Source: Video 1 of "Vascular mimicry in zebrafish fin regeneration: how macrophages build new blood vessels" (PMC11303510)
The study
The authors cut off about half of the caudal fin of adult transgenic zebrafish (10–20 months old), let it regrow, and examine how new blood vessels form in the regenerating tissue and which cell types are involved.

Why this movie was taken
It is the live-imaging part of the description of normal regeneration, to view macrophages and vessels together in the living fin. The line is Tg(fli1a:EGFP)//Tg(mpeg:mCherry): endothelial cells of the blood vessels are green, macrophages are red. No drug treatment is mentioned for this movie. The fish was anaesthetised with Tricaine and held under a thin cover glass; the methods give a Zeiss LSM880 with a 20× air objective for high-resolution in vivo imaging. Single panel, 20 frames, both colours overlaid. The text suggests about 7 days after amputation, but the movie itself carries no stage label. Frame interval and total duration are not given and no clock is printed. Scale bar 50 µm.

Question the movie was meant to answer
How do the red cells and the green vessels behave relative to each other over time in the regenerating fin?

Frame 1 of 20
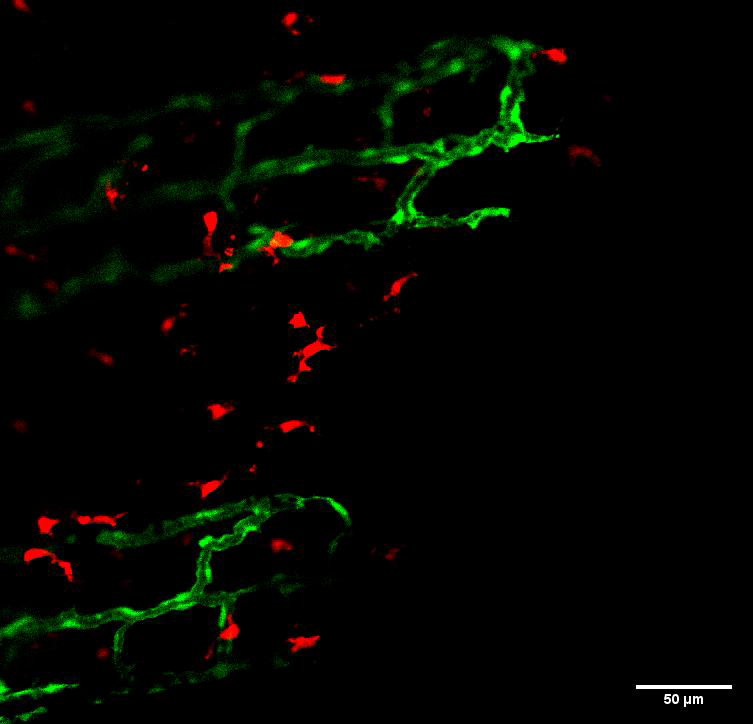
The regenerating fin is rebuilding its blood supply while macrophages patrol the new tissue. In other fin regenerates, a sprouting front invades avascular tissue and the plexus behind it remodels into one artery and two veins per bony ray [PMC4275597]. Macrophages clear debris and release signals that can support vessel growth; in zebrafish tumour grafts some sit at vessel tips and stop migrating while they stay there [PMC6307908]. The movie asks whether they do anything of this kind here.

The fli1a:EGFP endothelium forms two ladder-like networks, probably belonging to neighbouring rays, with long vessels joined by short cross-branches. Paired bright walls around a dark core suggest that many segments already have lumens. Toward the fin margin, the vessels end in thin processes, one beaded and one curved into a fine arc; these look like sprouts, though a vessel leaving the focal plane would look similar.

The mpeg:mCherry cells are mostly single, and many are elongated or branched, as expected of motile macrophages. Many occupy the vessel-free tissue between the networks, so they do not depend on vessel contact. A few overlap vessels, and the cell just beyond the uppermost tip sends a short process back over that tip's fine filament. This is the best candidate for a tip-associated macrophage, but overlap alone does not prove contact. In zebrafish, mpeg1 reporters can also mark macrophage-like metaphocytes in the skin and some B cells [PMC7237208, PMC9870062].

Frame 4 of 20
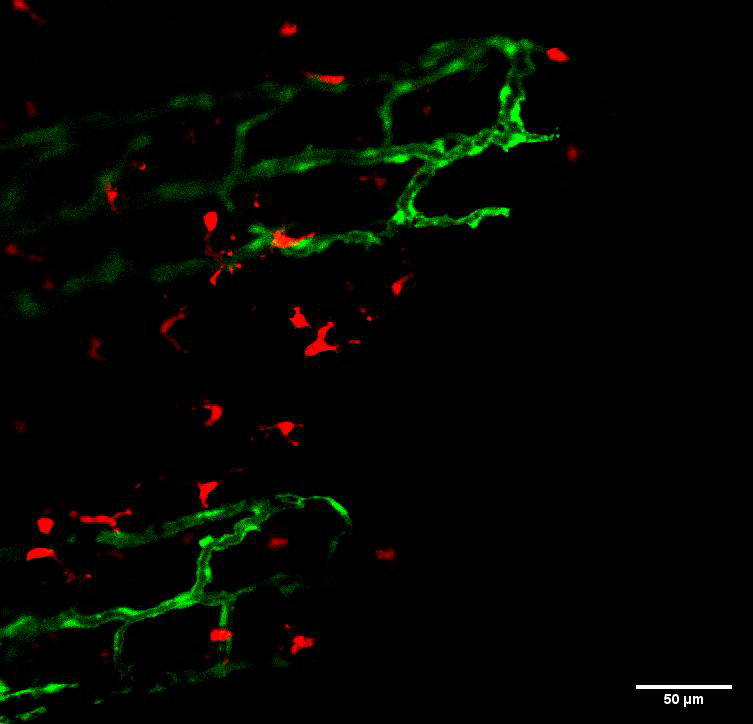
The macrophages are probing the regenerate far faster than the endothelium is remodelling. Most mpeg:mCherry cells reshape while their bodies move less than a cell length, so this looks more like local surveillance than directed migration. The encounter at the uppermost tip is short: the cell beyond it keeps its process over the tip's filament through frame 3, then withdraws it by frame 4 and lies just clear of it. The tip neither follows nor advances, so this touch, if it was one, did not pull the sprout outward.

In the tissue between the networks, the large branched cell pulls in its trailing lobe and becomes compact. Near the lower network, an elongated cell turns triangular and extends a process toward the adjacent vessel, while another cell's long tail thins into beads as its body stays put. Such cycles probably reflect actin-driven protrusion and contraction.

Cells at vessels behave no more uniformly: the one overlying the upper network's lowest long vessel stretches along it and shifts about 2 µm distally, whereas the one on a short cross-branch of the lower network retracts its process and rounds up. The other fli1a:EGFP tips and the junctions also hold their positions, so these contacts, if real, have no visible vascular effect over this interval.

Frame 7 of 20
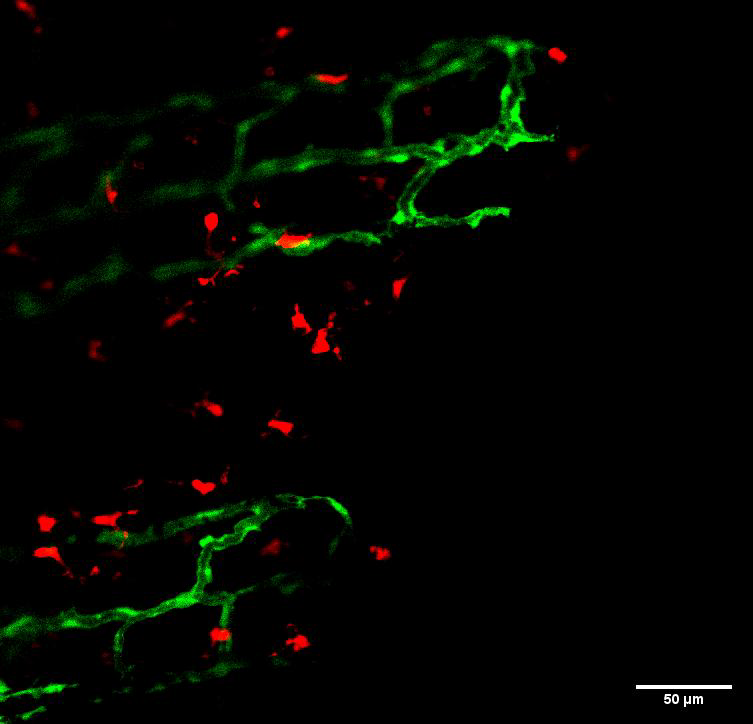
The macrophages keep sampling their surroundings, and where a vessel is in reach the encounter can be brief. The triangular mpeg:mCherry cell near the lower network withdraws the process it had aimed at the vessel by the next frame, then flattens and probes sideways, so that reach did not become a lasting attachment. Its proximal neighbour does the opposite: its body stays put while a thin process lengthens across the dim vessel segment. The cell on the upper network's lowest long vessel pulls in its side arms and glides about 4 µm distally as a smooth, elongated body, consistent with crawling along the wall, though the overlay cannot prove contact.

Macrophages away from vessels reshape just as much: the arched cell below the upper network shortens, and others swap fine arms for compact bodies. Protrusive activity is therefore probably intrinsic, or driven by tissue cues, rather than triggered by endothelium.

The fli1a:EGFP network gains no branch or junction, including beneath the persistent cells, but one sprout end does change. The beaded filament at the tip of the upper network's middle long vessel shrinks and loses its terminal bead, so the tip probably withdraws a fine protrusion by about 3 µm, unless it tilts out of focus. The nearest macrophage lies several micrometres away, so nothing ties the loss to contact.

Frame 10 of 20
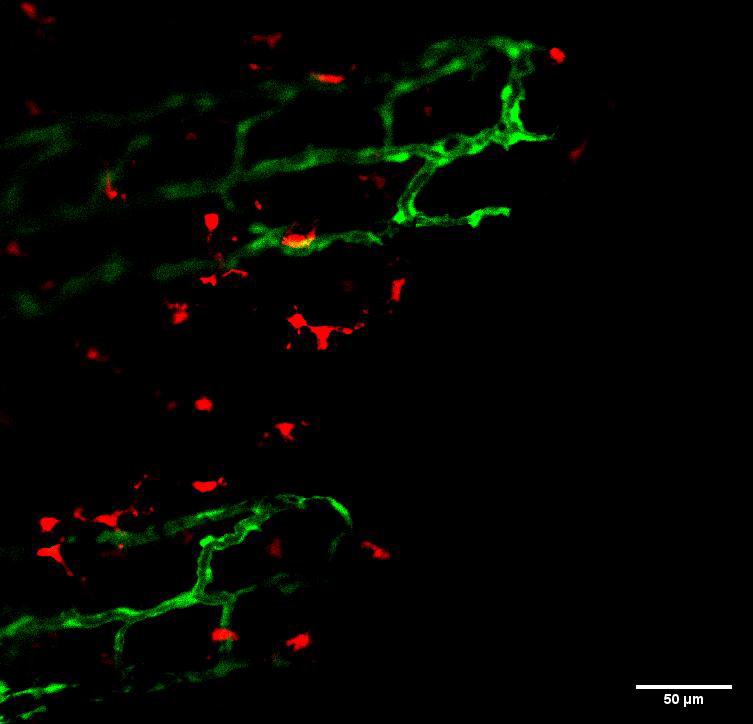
The macrophages keep changing shape, and the same cell alternates between reaching out and pulling in. Across the dim segment of the lower network, the thin mpeg:mCherry process noted earlier fades to isolated dots, so it has probably retracted or left the focal plane. The cell on the upper network's lowest long vessel creeps a further 3 µm distally, making about 10 µm since the start, and sends out short arms again. It therefore moves along the vessel without leaving it, as a crawling perivascular cell would. The cell on the lower cross-branch flattens across it, so residence at a vessel does not mean a fixed shape.

Between the networks, one of a closely apposed pair swings its protrusions distally and becomes T-shaped. Another cell stretches proximally, then rounds up about 5 µm that way, a small step rather than sustained migration. Beyond the curved vessel end, a compact cell elongates partly toward it and narrows the gap from about 15 to 10 µm, but does not close it.

The fli1a:EGFP tips neither advance nor join, and the middle long vessel's tip, now ending in a faint wisp, does not regrow its bead. A dark oval near the distal junction is clearer, perhaps local lumen widening or a slight focal change.

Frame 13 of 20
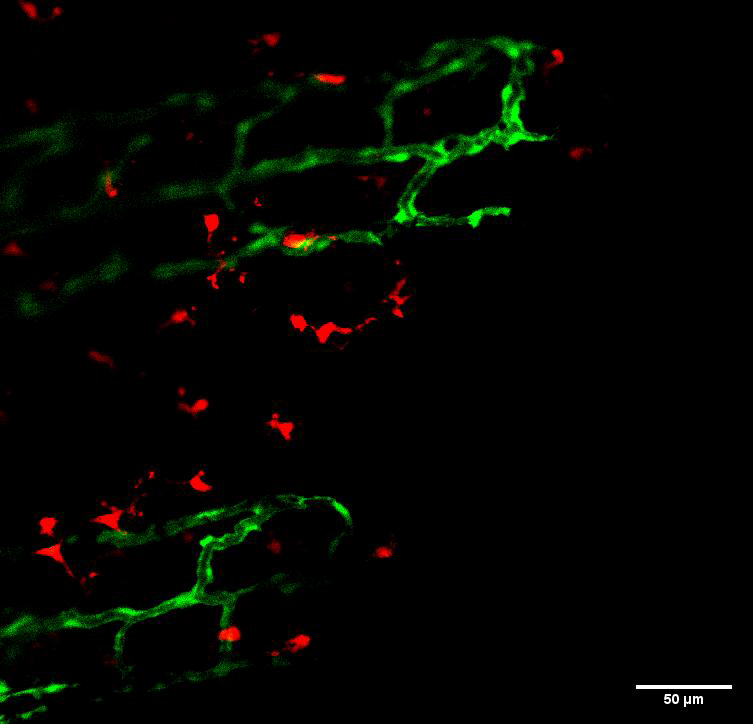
The macrophages continue to extend and withdraw processes around an endothelium that stays essentially fixed. Past the curved vessel end, the mpeg:mCherry cell that had stretched partly toward it pulls in that extension and rounds up at its distal end. The gap widens again to about 18 µm, so the approach led to no bridging. The cell beyond the uppermost tip bends into a hook that points past the tip, and its nearest edge draws a few micrometres away; the tip does not advance.

Probing starts elsewhere at the same time. At the upper network's lowest long vessel, one of the small forked arms just below the wall joins up with fragments crossing the vessel. These arms probably belong to the compact cell above, whose stalk reached this spot in the opening frames, so one macrophage may straddle the vessel. The cell resident farther distally on the same vessel stops gliding and sends a fine arm distally along it, while the one on the lower cross-branch rounds up again. Away from vessels, a round cell puts out a proximal lobe and the T-shaped cell loses its stem. This unsynchronised cycling fits local surveillance, though contact-dependent signalling without visible remodelling remains possible.

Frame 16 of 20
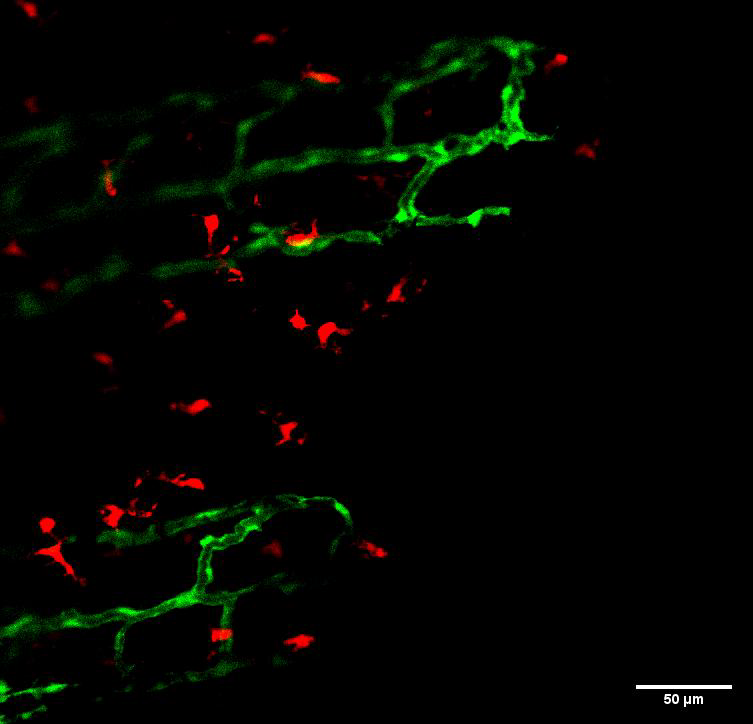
The macrophages keep cycling through extension and retraction, and some return to targets they had left. The mpeg:mCherry cell past the curved vessel end, rounded up earlier, stretches toward it again over the last two frames. It narrows the gap from about 17 to 10 µm but does not close it, so this is repeated probing rather than a single failed approach, though a chance reach cannot be excluded.

Above the lower network, one cell's thin proximal thread is replaced by a thick process, probably as cytoplasm flows into it. Its proximal neighbour, the cell that earlier sent a thin process across the dim vessel segment, rounds its body and sends branched processes distally. Farther proximally, another cell's beaded tail thickens.

The cell on the upper network's lowest long vessel lifts an arm away from the wall but stays on the vessel; the one on the cross-branch flattens and shifts about 5 µm across it. More of the fork below the upper vessel now lines up with fragments crossing from the compact cell above, which strengthens the case for one cell straddling the wall.

The fli1a:EGFP tips and junctions remain unchanged.

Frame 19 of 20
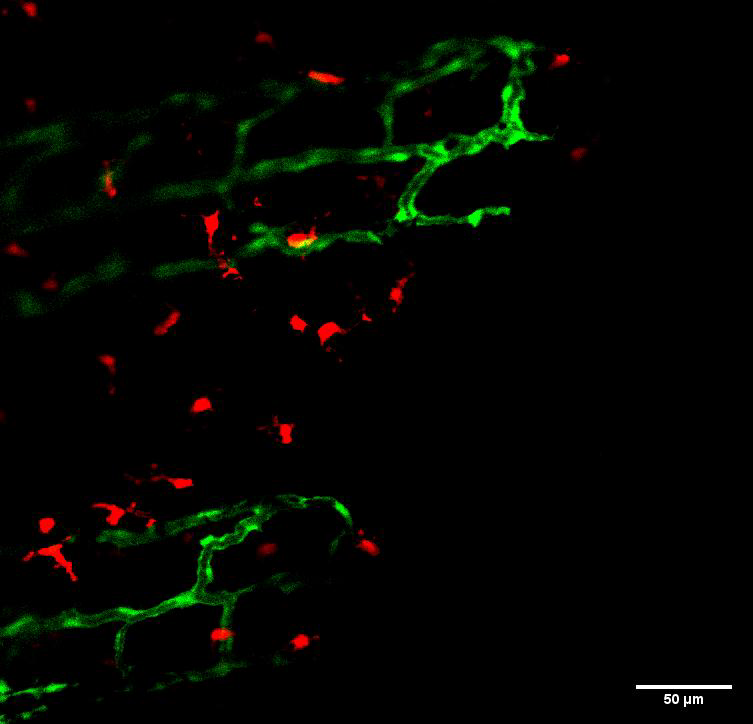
The macrophages are still sampling their surroundings, and the endothelium again shows no response to their closest approach. Past the curved vessel end, the mpeg:mCherry cell pushes a blunt front alongside the vessel end in frames 17 and 18, leaving only about 6 µm. By frame 19 it has pulled that front back to about 9 µm, leaving a small fragment nearer the endothelium. This strengthens the case for repeated probing, but the cell turns back without a clear bridge and the vessel end does not move toward it.

The cell on the upper network's lowest long vessel withdraws its raised arm and stays as a compact body. Just proximal to it, a more continuous thread now links the compact cell to the fork across the vessel, supporting the view that they are one cell.

Away from vessels, the distal member of the apposed pair extends a long process toward another macrophage, then the process shortens and its far part breaks into fragments. Above the lower network, the thick process retracts and a thin thread replaces it, so that thickening was transient. Such reversals fit local surveillance, though signalling without visible remodelling remains possible.

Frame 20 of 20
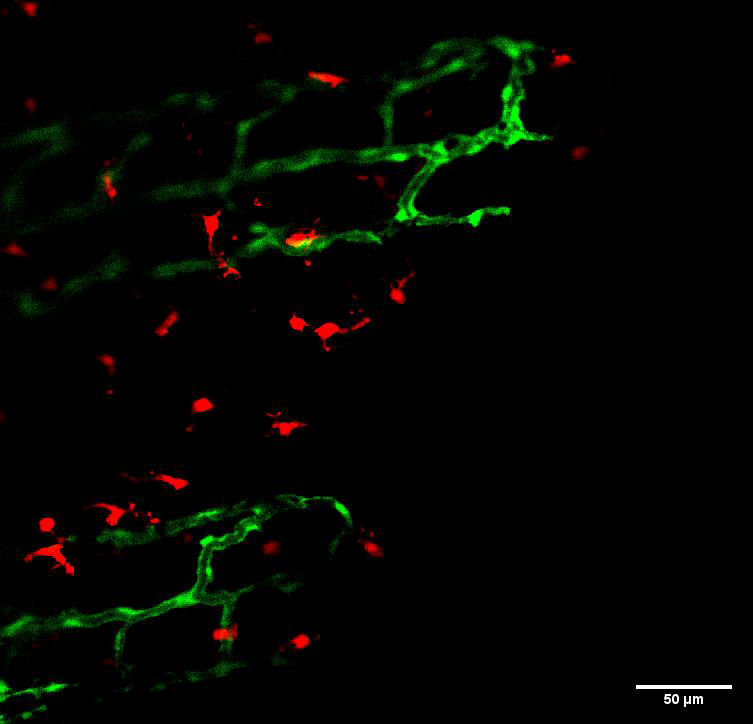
The macrophages finish the movie still reaching and retracting beside an almost unchanged endothelium. Past the curved vessel end, the mpeg:mCherry cell backs off by a further 2 µm, with small fragments still nearer the vessel, so its last approach also ends without a bridge. The cell on the upper network's lowest long vessel stays there and raises fine arms again.

Between the networks, the distal member of the apposed pair again shows a nearly continuous process toward its distal neighbour, and a thin thread now spans the gap to its partner. Links this thin can come and go as the process thickens, thins or shifts in focus. Another cell nearby swaps its upright shape for a sideways one.

Across the movie, macrophages mostly survey locally, with or without a vessel in reach. The fli1a:EGFP tips and junctions never visibly advance or fuse, and the one lasting tip change is the early loss of a fine filament from the middle long vessel of the upper network. Without a time scale or macrophage depletion, slower or signalling-based support for vessel growth cannot be excluded.

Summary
The regenerating fin holds a partly lumenised endothelial network, and motile macrophages survey the tissue around it. From frame 1, the fli1a:EGFP vessels form two ladder-like networks with thin distal ends. Through frame 20 no tip or junction visibly advances or fuses. The one clear tip change is a loss: between frames 5 and 10 the upper network's middle long vessel loses its terminal bead and shortens by about 3–5 µm, which looks like withdrawal of a fine protrusion, though a local focal change is possible.

The mpeg:mCherry macrophages meanwhile extend and retract processes out of step with one another, whether or not a vessel is nearby. Most remain local, with a few slow displacements. The cell just above the lower network drifts about 20 µm proximally, mostly after frame 11. The cell on the upper network's lowest long vessel glides about 10 µm distally along it, nearly all by frame 10, then stays. The cell on the lower cross-branch shifts 5–6 µm to and fro across it several times.

Macrophages therefore change much faster than vessels. Frame interval and duration are unknown, so I can give no rates.

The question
The movie answers the question partly. Macrophages move and probe near vessels, and a few overlap them throughout (frames 1–20), notably on the upper network's lowest long vessel and on the lower cross-branch. Encounters at tips are transient. At the uppermost tip, a macrophage process overlaps the tip's filament in frames 1–3 and is withdrawn by frame 4; the cell stays close until about frame 10, then its nearest edge draws away. Past the curved vessel end, one cell approaches twice, to about 10 µm at frame 10 and 6 µm at frames 17–18, and retreats each time. Many macrophages probe similarly in vessel-free tissue, so vessel proximity is not required.

The caption supplied with the movie describes vascular segments expanding behind macrophages at the tips. Macrophages do lie near tips, but I saw none guide a sprout, bridge two tips or precede a new branch, and no tip grew toward one. Such growth may need longer imaging than this.

Overlap in the overlay does not establish contact. Without a time scale or macrophage depletion, the movie cannot tell whether macrophages support slower vessel growth through signals.

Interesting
1. A slender cell lies along the upper network's uppermost vessel throughout and keeps its elongated form, apart from a proximal extension around frames 15–18. It is steadier than the actively probing cells, but a few macrophages away from vessels are just as steady. It may be a perivascular macrophage, or an mpeg1-positive cell in another layer, such as a metaphocyte. Confidence in persistence is high, in identity low. Three-dimensional imaging with metaphocyte and macrophage markers would test this.

2. Dark openings near the upper network's distal junction become modestly larger and clearer by frames 13–20. They could be widening lumens, gaps between adjoining vessels, or pillars that split a vessel. Confidence is low, because the vessels also dim slightly and a focal change would look similar. Z-stacks with an intravascular dye and a junction marker would separate these.

3. The distal member of the apposed pair reaches repeatedly toward the same neighbour (frames 10, 13, 18 and 20), with shorter processes between, and thin links to its stationary partner come and go. This could be macrophage-to-macrophage communication or reuse of a matrix track. Confidence in the repeated reach is moderate, in its function low. Faster volumetric imaging with a membrane reporter and laser cutting of the process could test it.

